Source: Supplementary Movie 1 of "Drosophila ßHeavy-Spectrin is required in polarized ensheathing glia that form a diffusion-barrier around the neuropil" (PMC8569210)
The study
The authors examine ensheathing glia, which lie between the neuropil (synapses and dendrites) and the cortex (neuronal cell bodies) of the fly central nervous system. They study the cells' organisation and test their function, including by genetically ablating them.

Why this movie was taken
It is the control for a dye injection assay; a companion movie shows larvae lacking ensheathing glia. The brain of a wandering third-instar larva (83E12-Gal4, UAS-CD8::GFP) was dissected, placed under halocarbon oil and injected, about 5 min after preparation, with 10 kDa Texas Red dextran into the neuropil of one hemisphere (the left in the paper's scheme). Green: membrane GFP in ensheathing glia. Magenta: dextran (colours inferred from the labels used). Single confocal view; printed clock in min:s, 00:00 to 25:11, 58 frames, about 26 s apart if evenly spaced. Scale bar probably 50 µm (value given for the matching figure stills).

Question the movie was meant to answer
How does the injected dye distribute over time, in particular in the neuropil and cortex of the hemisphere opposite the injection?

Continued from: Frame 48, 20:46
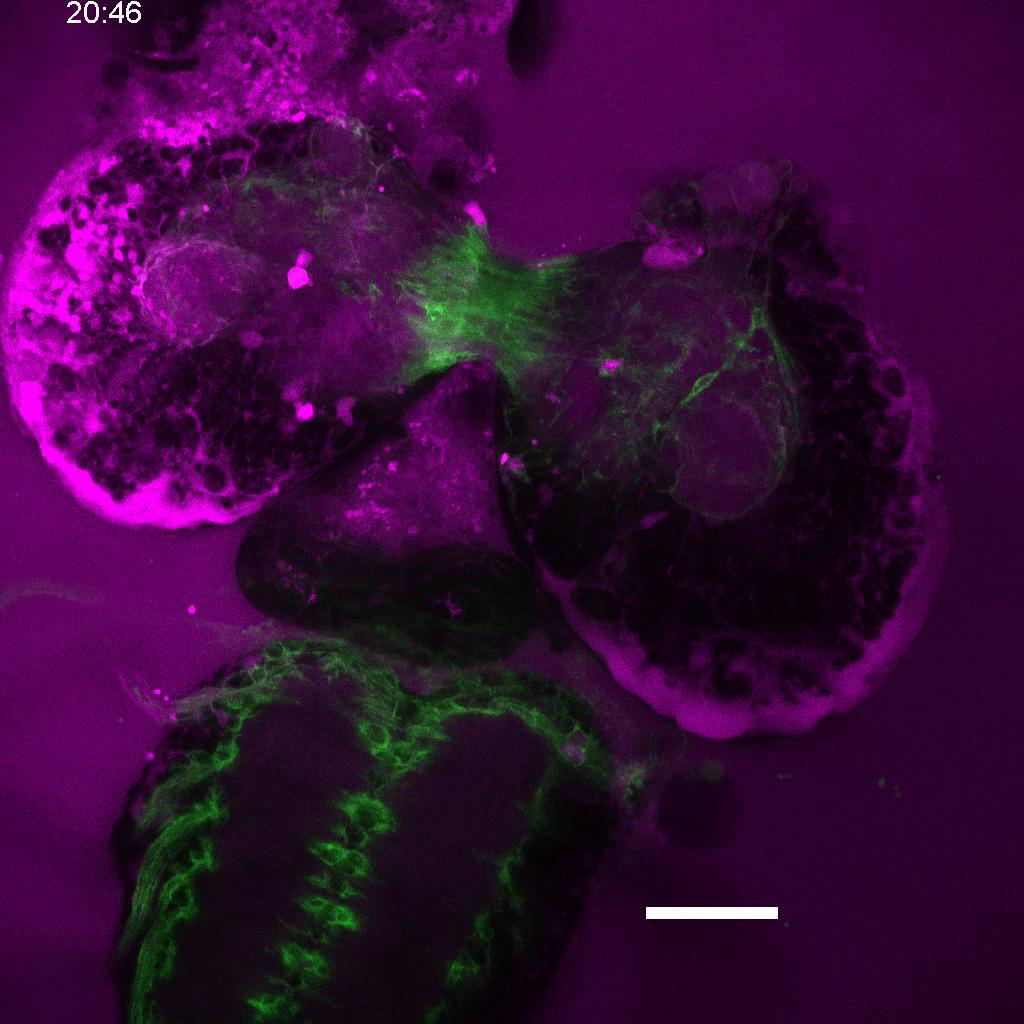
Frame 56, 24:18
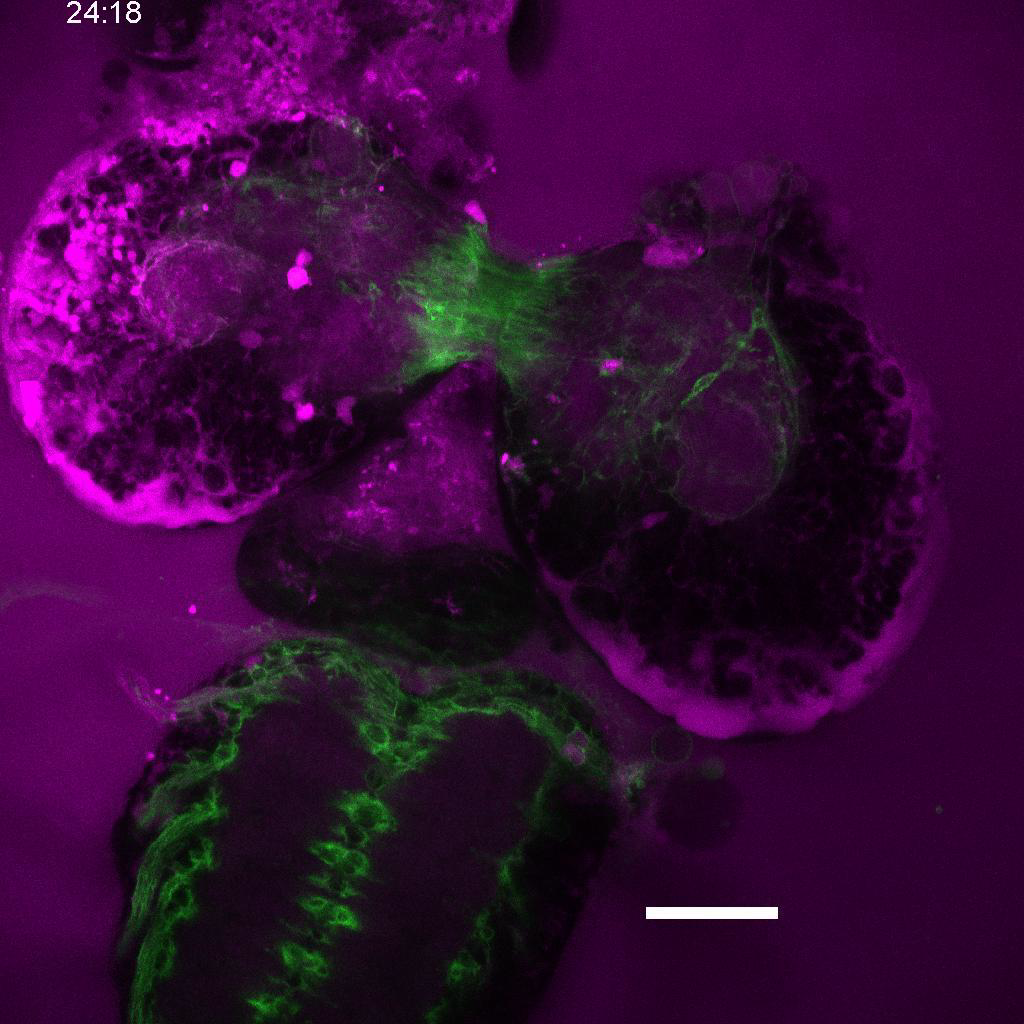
A neuron-sized cell in the upper cortex of the injected lobe probably lost its membrane integrity in this interval. It excluded dextran until 21:39, began filling by 22:06, and then loaded along a smooth, slowing curve over about two minutes before staying bright. It is roughly 7 µm across if the bar is 50 µm. Its neighbours did not change or shift with it, so drift into focus explains this poorly. An intact membrane should exclude 10 kDa dextran, so injury from injection or dissection probably let it in, and the gradual filling suggests entry through a limited opening rather than instant rupture. The cell outshines the clefts around it, perhaps because its whole interior is open to dye or its contents bind it. This supports reading the other compact, loaded bodies as damaged cells, though dye there may have entered and bound rather than simply been trapped.

The larger distribution barely changes. In the opposite lobe, neuropil dye remains faint and even, the bordering cortex remains mostly darker, and the rim makes no clear inward advance. Slow exchange across the glial border still fits, without excluding tight cortex glial packing.

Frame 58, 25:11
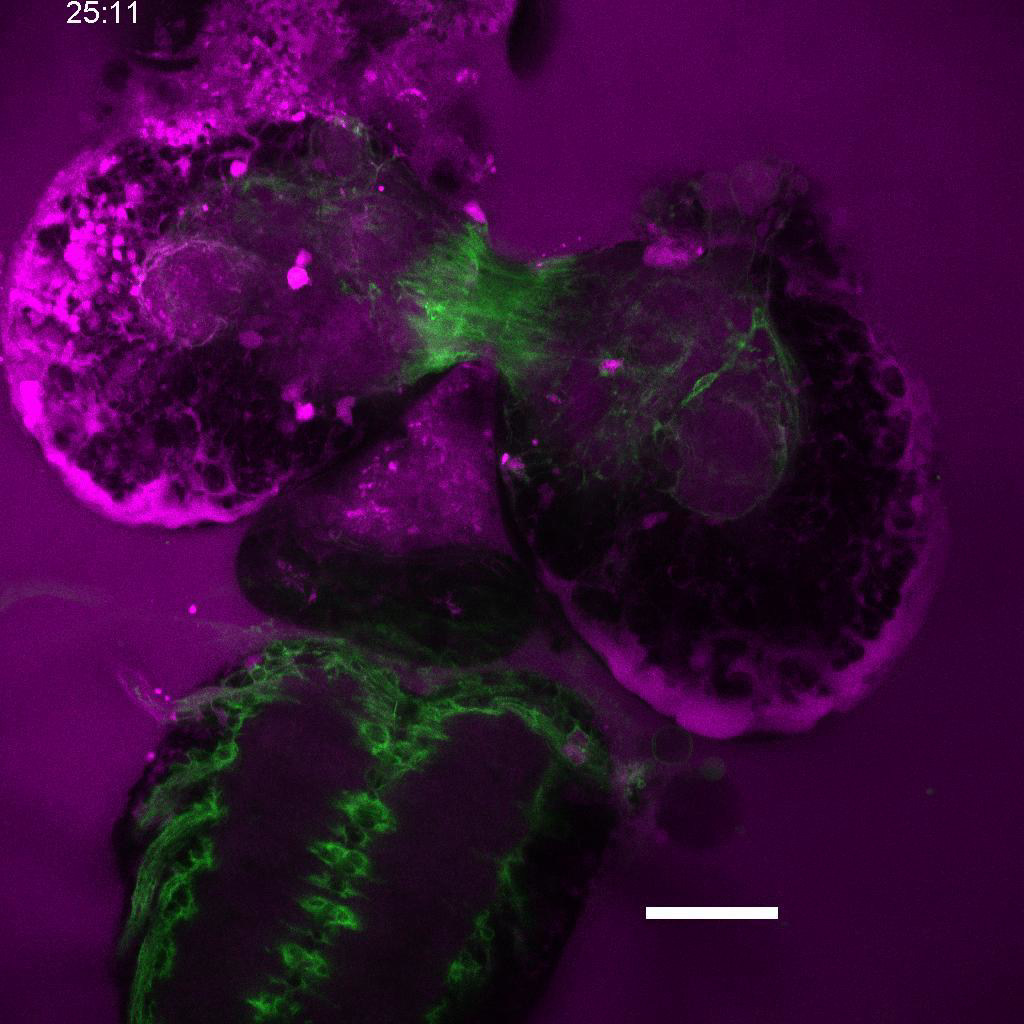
The system does not visibly change over these last 53 seconds, so the recording ends with its compartments still unequal. In the opposite lobe, dextran remains faint and even in the neuropil and the glia-outlined round domain, most of the bordering cortex stays darker, and the surface rim has not moved inward. The cord ends with a similar step between its neuropil and the cortex on its far side. The recently filled cell in the injected lobe's upper cortex also keeps its dye, as expected if the dextran is bound or leaves only slowly.

Dextran entered the opposite medial neuropil within about a minute and the round domain within about three, yet more than twenty further minutes did not erase the step at the neuropil border. That contrast fits ensheathing glia slowing exchange without sealing it completely. Tightly packed cortex glia could leave a similarly dark cortex, and this control cannot separate the two. Brains lacking ensheathing glia, imaged at matched planes and measured, are needed: if these cells form the barrier, their loss should let more dye pass from neuropil into cortex.

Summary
In the larval brain, ensheathing glia line the border between synaptic neuropil and the cell-body cortex, and dextran reports how easily extracellular solutes cross it. At 00:00 the injected lobe is loaded, including its cortex, while the opposite lobe is essentially dye-free. Dye is already faint in the opposite medial neuropil at 00:26, clear there by 01:19, and reaches the round lateral domain by 03:05, probably having diffused through clefts between commissural neurites. That neuropil fills until about 08:00 to 12:00, then slips by roughly a tenth by the end, while the injected neuropil loses dye throughout. Most of the cortex beside it stays darker to 25:11. Dye also fills the cord's neuropil from its anterior end. From about 03:05 a separate rim builds around the opposite lobe and outlines superficial cells, probably fed by leakage from the injection wound; after 13:42 it brightens little more and does not advance inward. The injected lobe keeps losing dye, and near 22:00 one cortical cell there starts to fill, probably through membrane damage.

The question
The movie answers the distribution question clearly for the opposite lobe: dye enters neuropil through the commissure within the first minutes, and most adjoining cortex holds only about a quarter to a third of the neuropil signal from 10:10 to 25:11. The cortex is not entirely dye-free. Its outermost cells are outlined, and faint lines run between some deeper ones, but the signal is strongest at the surface, which favours entry from outside. The movie answers only partly why the step persists. Slow exchange across ensheathing glia fits, and later work describes these cells as an internal diffusion barrier (PMC8891220, PMC11153769), but tightly packed cortex glia would also leave little space for dye. The ablation movie does not settle this by eye: its opposite neuropil, including a round domain, still outshines nearby deep cortex by about threefold, and a surface rim forms there too. Planes and dye loads differ and each condition is one brain, so matched measurements across several brains are needed.

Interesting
The opposite lobe's outer rim exceeds the leaked dye just outside it from about 03:05 and is about twice as bright by the end. Dextran may be collecting in a fluid film or superficial glial layer, and may be seeping past a weakened surface barrier. The rim is certain, its location uncertain. Labelling perineurial and subperineurial glia, and bathing uninjected brains in dextran, would test this.

The cord's neuropil, black at 00:00, fills from front to back, the half-rise moving some 60 µm between about 05:00 and 09:30, and anteriorly ends about four times brighter than the cortex on its far side. Dye is probably descending through continuous neuropil and meeting a similar border. The filling is clear, and steady GFP argues against bleed-through; the route is a guess. Injecting the cord directly and following dye forward would test it.

The tissue between lobes and cord, whose identity is unclear, gains diffuse dye and a few puncta by 03:05, and more puncta later. These could be endocytosed dextran or dye stuck to debris. I am fairly sure of the puncta but not of uptake. Endosomal markers and blocking endocytosis, for example with temperature-sensitive shibire, could distinguish these.

